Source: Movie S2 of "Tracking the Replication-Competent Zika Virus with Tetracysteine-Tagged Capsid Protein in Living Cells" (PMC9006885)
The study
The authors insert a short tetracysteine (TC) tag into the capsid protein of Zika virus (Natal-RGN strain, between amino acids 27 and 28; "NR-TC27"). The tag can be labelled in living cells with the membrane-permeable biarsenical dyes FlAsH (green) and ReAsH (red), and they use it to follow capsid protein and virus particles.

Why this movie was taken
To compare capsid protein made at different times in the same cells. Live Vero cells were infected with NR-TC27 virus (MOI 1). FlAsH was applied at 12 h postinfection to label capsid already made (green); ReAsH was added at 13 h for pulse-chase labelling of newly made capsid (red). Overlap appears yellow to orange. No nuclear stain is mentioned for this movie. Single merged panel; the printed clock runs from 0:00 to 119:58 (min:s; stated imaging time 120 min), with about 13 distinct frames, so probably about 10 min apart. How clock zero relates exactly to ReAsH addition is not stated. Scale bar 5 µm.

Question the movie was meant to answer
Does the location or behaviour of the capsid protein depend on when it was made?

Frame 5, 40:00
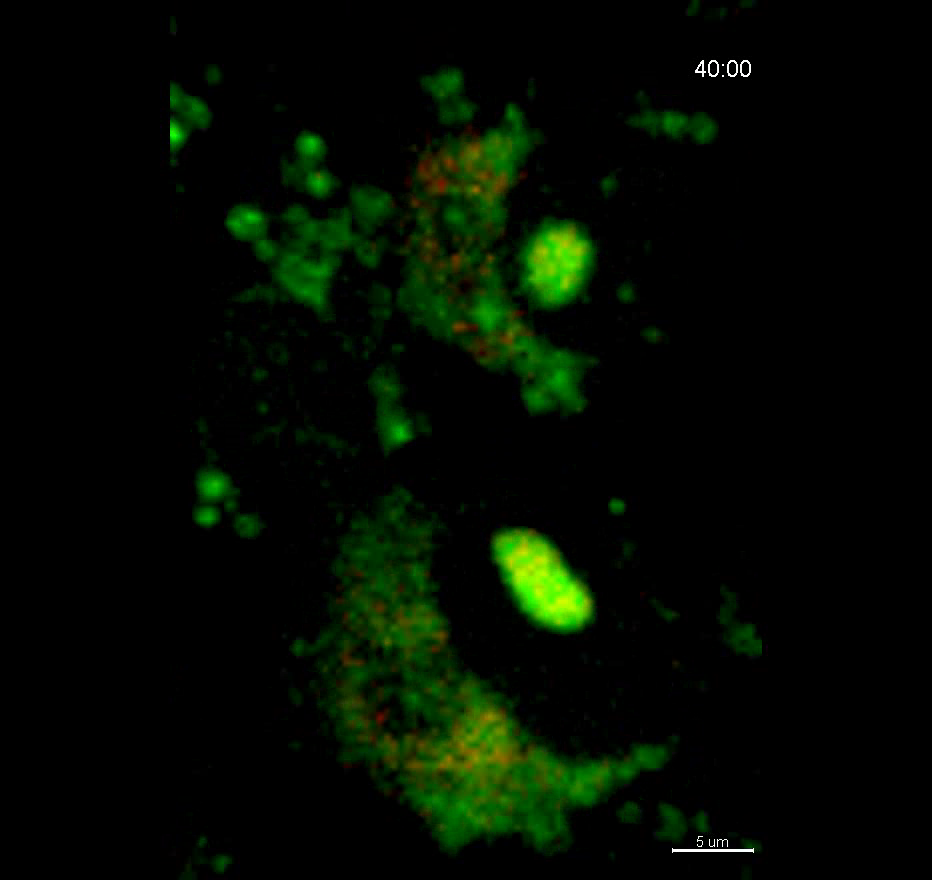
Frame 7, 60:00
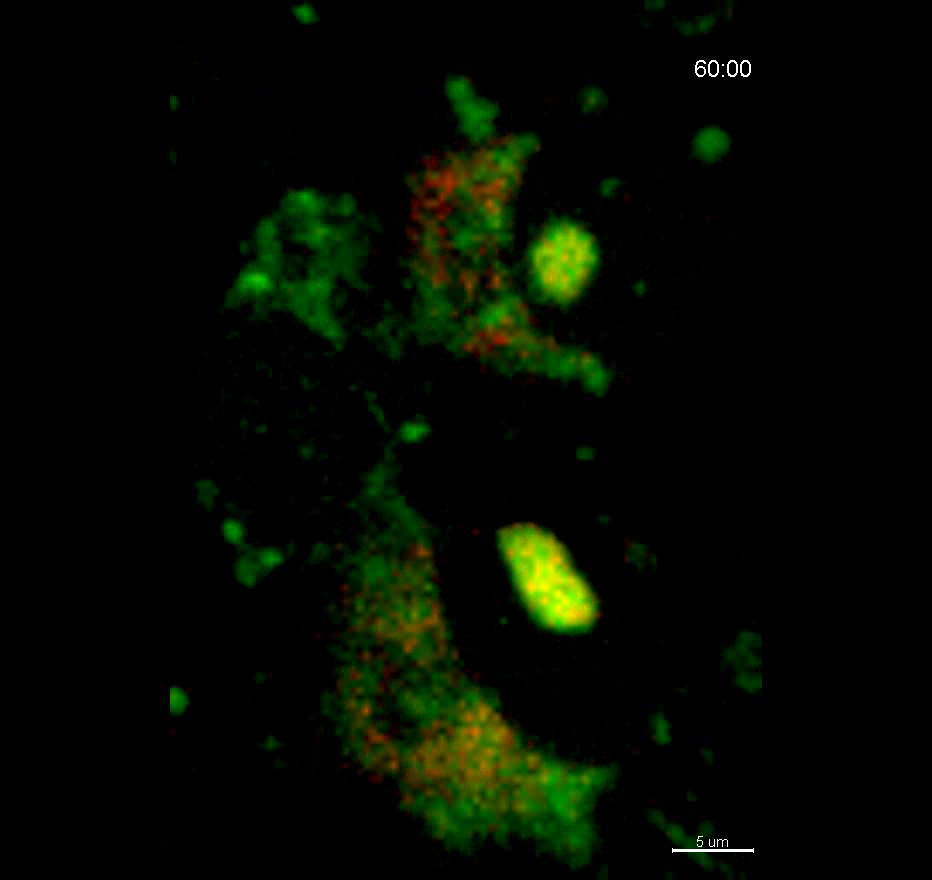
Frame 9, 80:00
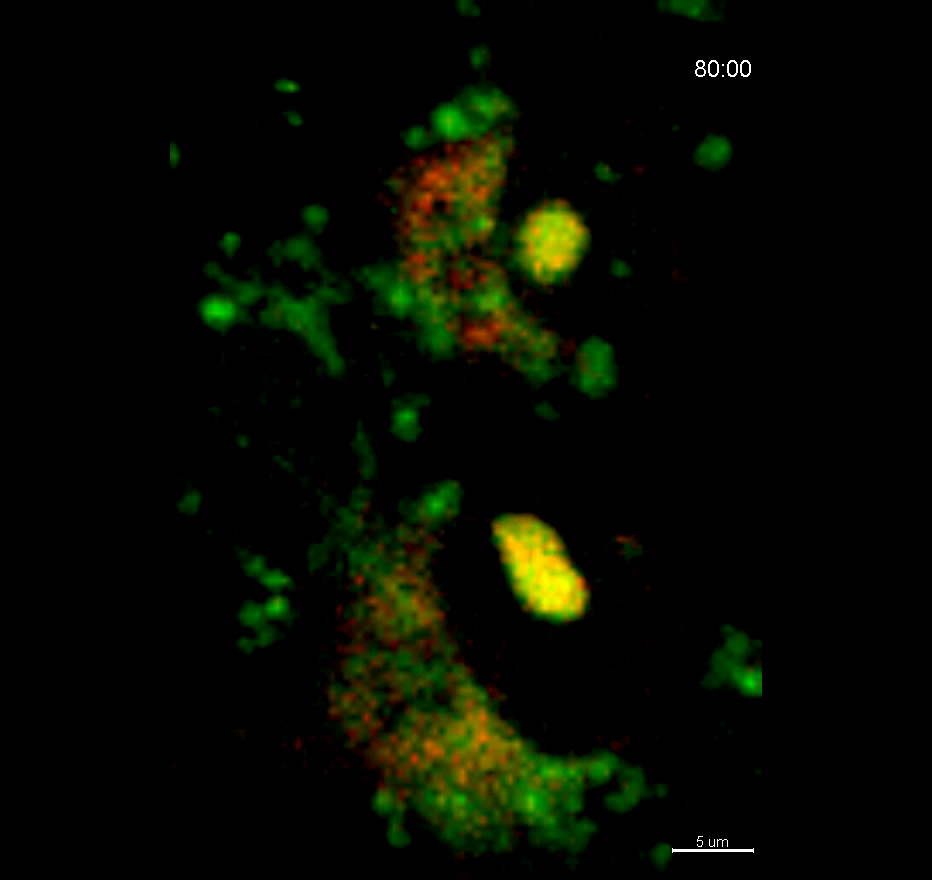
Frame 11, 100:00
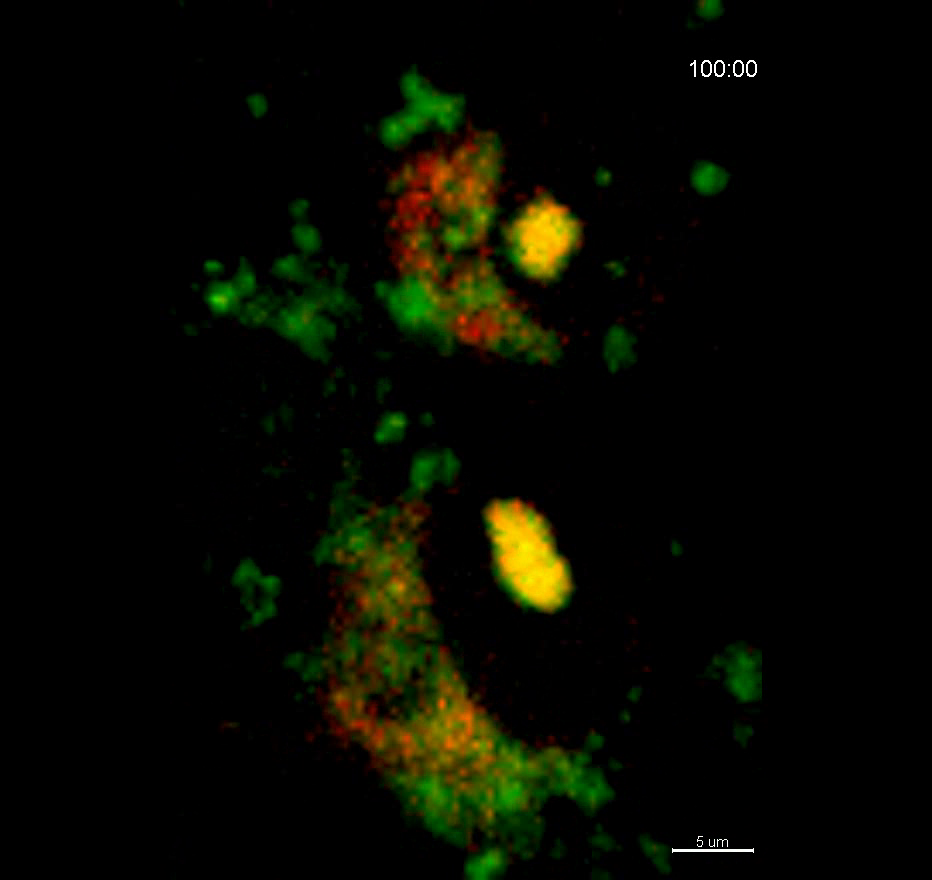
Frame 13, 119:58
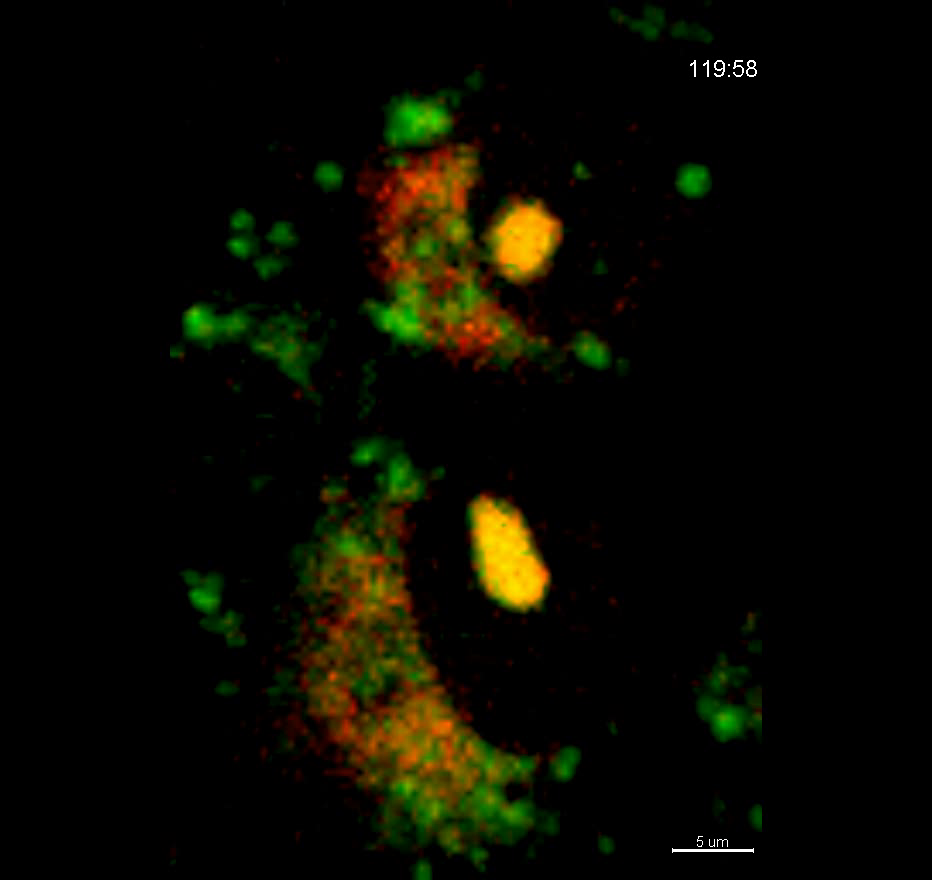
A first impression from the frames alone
Capsid of younger apparent age is enriched on the outer side of the crescent in both cells, and simple channel misalignment seems unable to explain it. Seen: ReAsH builds an outer band in the upper crescent and later a weaker outer margin in the lower one, while adjacent regions stay FlAsH-weighted. Both crescents open the same way, so a fixed shift between the two channels could fake this in both cells. However, in late close-ups the lower nucleolus has its FlAsH fringe on the same side as the crescents' outer edges and its ReAsH-rich edge on the opposite side, so any offset runs against the outer band. Inference: the separation is probably biological. It may mark ER where capsid is being made or newly retained, with older copies already packaged or moved inward. Established: flavivirus capsid is made at ER membranes, and distinct ER-derived subregions form during infection.

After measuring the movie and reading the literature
One patch of newer Zika capsid, not rim
In one of two infected cells, an outer patch loses the dye marking older Zika capsid while gaining the dye meant for newer capsid; it is not caused by colour misalignment, but it is one patch among many and not an outer rim of new capsid.

Two Vero cells carry Zika capsid in a nucleolus and a crescent of perinuclear cytoplasm, labelled first with FlAsH and later with ReAsH. The first reader saw ReAsH enriched on the outer side of both crescents and argued that misalignment could not be the reason.

The tests that would establish capsid age, a dye swap and a FlAsH saturation control, cannot be run on this movie. The spatial tests that could be run went against a general outer rim. Averaged over each crescent, the outermost fifth is ReAsH-poor in 2 of 2 cells at the end. ReAsH share does not rise with depth, and in the lower cell it follows image-left. The best sector of each cell is no stronger than random patches of the same grain would give. Two lower-cell strips show no outward shift of ReAsH.

What remains is one patch in 1 of 2 cells. In the upper cell's outer upper-left part ReAsH/FlAsH is 1.9- to 3.5-fold higher outside than inside in 10 of 10 frames from 30 min, survives removal of bright FlAsH bodies, and appears in a mask-free strip as a 0.7-1.9 µm separation in 8 of 8 frames from 50 min. There FlAsH drops from 49 to 9 while ReAsH rises from 3 to 61; further in, ReAsH rises even more, to 130, and FlAsH stays. The red band is thus largely a place that older label left. The lower cell has one weaker bend.

Misalignment is not the cause: red sits about a pixel right and up of green at both nucleoli, opposite to the band, and correcting it changes little. Energy transfer is disfavoured because FlAsH survives where ReAsH is strongest. Unsaturated labelling, self-quenching (known for packed HIV nucleocapsid), edge clipping and thin-edge focus remain open.

The paper states that distribution was unaffected by expression time. At the level of nucleolus and perinuclear region that holds; its Fig 5B shows the finer separation without comment. Movie S1 has one capsid dye and no outer band, so it cannot test it. Zika is known to gather ER inward and build structured factories in Vero 76 cells, which would suit an age gradient, but this movie gives it about 7%. I found no paper mapping old against new flavivirus capsid. The next test is a dye swap with registered z-stacks in many cells facing different directions.

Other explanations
1. Fixed lateral shift: about 3%. Offset is about 1 px and opposite; a pure 8-px shift gives +0.53 to +0.72 in the upper patch at 50-120 min against +0.90 to +1.79 observed. The image-left trend in the lower cell is a left-limb versus right-limb difference that a 1-px opposite shift cannot make, but it does meet one of the first reader's own refuting signs.
2. Dye chemistry, not age: about 15%. Unsaturated FlAsH sites or uneven ReAsH access are untested. Energy transfer or quenching by ReAsH is disfavoured: inner cytoplasm gains more ReAsH (1 to 130) without losing FlAsH (54 to 69), and the nucleolus loses little FlAsH (peak 217 to 180) as ReAsH goes to 251. Self-quenching of packed FlAsH is known for HIV NCp7 (PMC6353972) and is untested here.
3. Axial offset or focus: about 7%. Nucleolar areas match at 120 min (3404 vs 3423; 5209 vs 5202 px); a thin edge could still differ.
4. Clipping, saturation, noise: about 3% for the patch. ReAsH is too dim before 30 min to use; nucleolar ReAsH saturates late. Black-level clipping could exaggerate the FlAsH loss at the edge.
5. FlAsH-rich bodies: explain many negative sectors, not the positive patch.
6. True outer-to-inner age gradient: about 7%; see the novel case.

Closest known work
Nearest: PMC9006885 (opened, source). Same data; pictures the pattern, claims no age effect. Left as new: only the measured statement that in 1 of 2 cells the two labels separate in one outer patch, with FlAsH loss and ReAsH gain.
PMC10754076 (opened): Zika-induced ER clusters merge and move to the perinuclear region at about 0.04 µm/min; ER marker, not capsid age.
PMC5915449 (opened): structured perinuclear Zika factories in Vero 76 cells; no age label.
PMC7260208 (opened): spatially heterogeneous dengue capsid motion; no old/new split.
PMC5715299 (opened): FlAsH labelling of influenza NS1 at different infection times; similar method, other protein.
PMC6353972 (opened): FlAsH self-quenching in packed HIV nucleocapsid; basis of a rival.
PMC2760139, PMC11637433 (search results only): dengue capsid on lipid droplets; ER-localised flavivirus protein synthesis.

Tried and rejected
Whole-crescent depth profiles found no outer band. Sector analysis depends on an assumed nuclear centre (no nuclear stain) and on masks that include attached FlAsH bodies; I therefore removed bodies and used mask-free strips. Crescent-tip sectors gave extreme values (to about -4.6) driven by few pixels or bodies and were not interpreted; one upper sector (210-240°) is positive at 100 min only (+1.64) and strongly negative at 110 and 120. Early nucleolar offsets (before about 50 min) were noisy. Random-patch test and regression were added on review and went against the general claim; the surrogates are Gaussian fields matched in spread and correlation length, run at five frames, so they test spatial uniqueness, not persistence. Energy-transfer check added. Movie S1 drift was not counted as support.

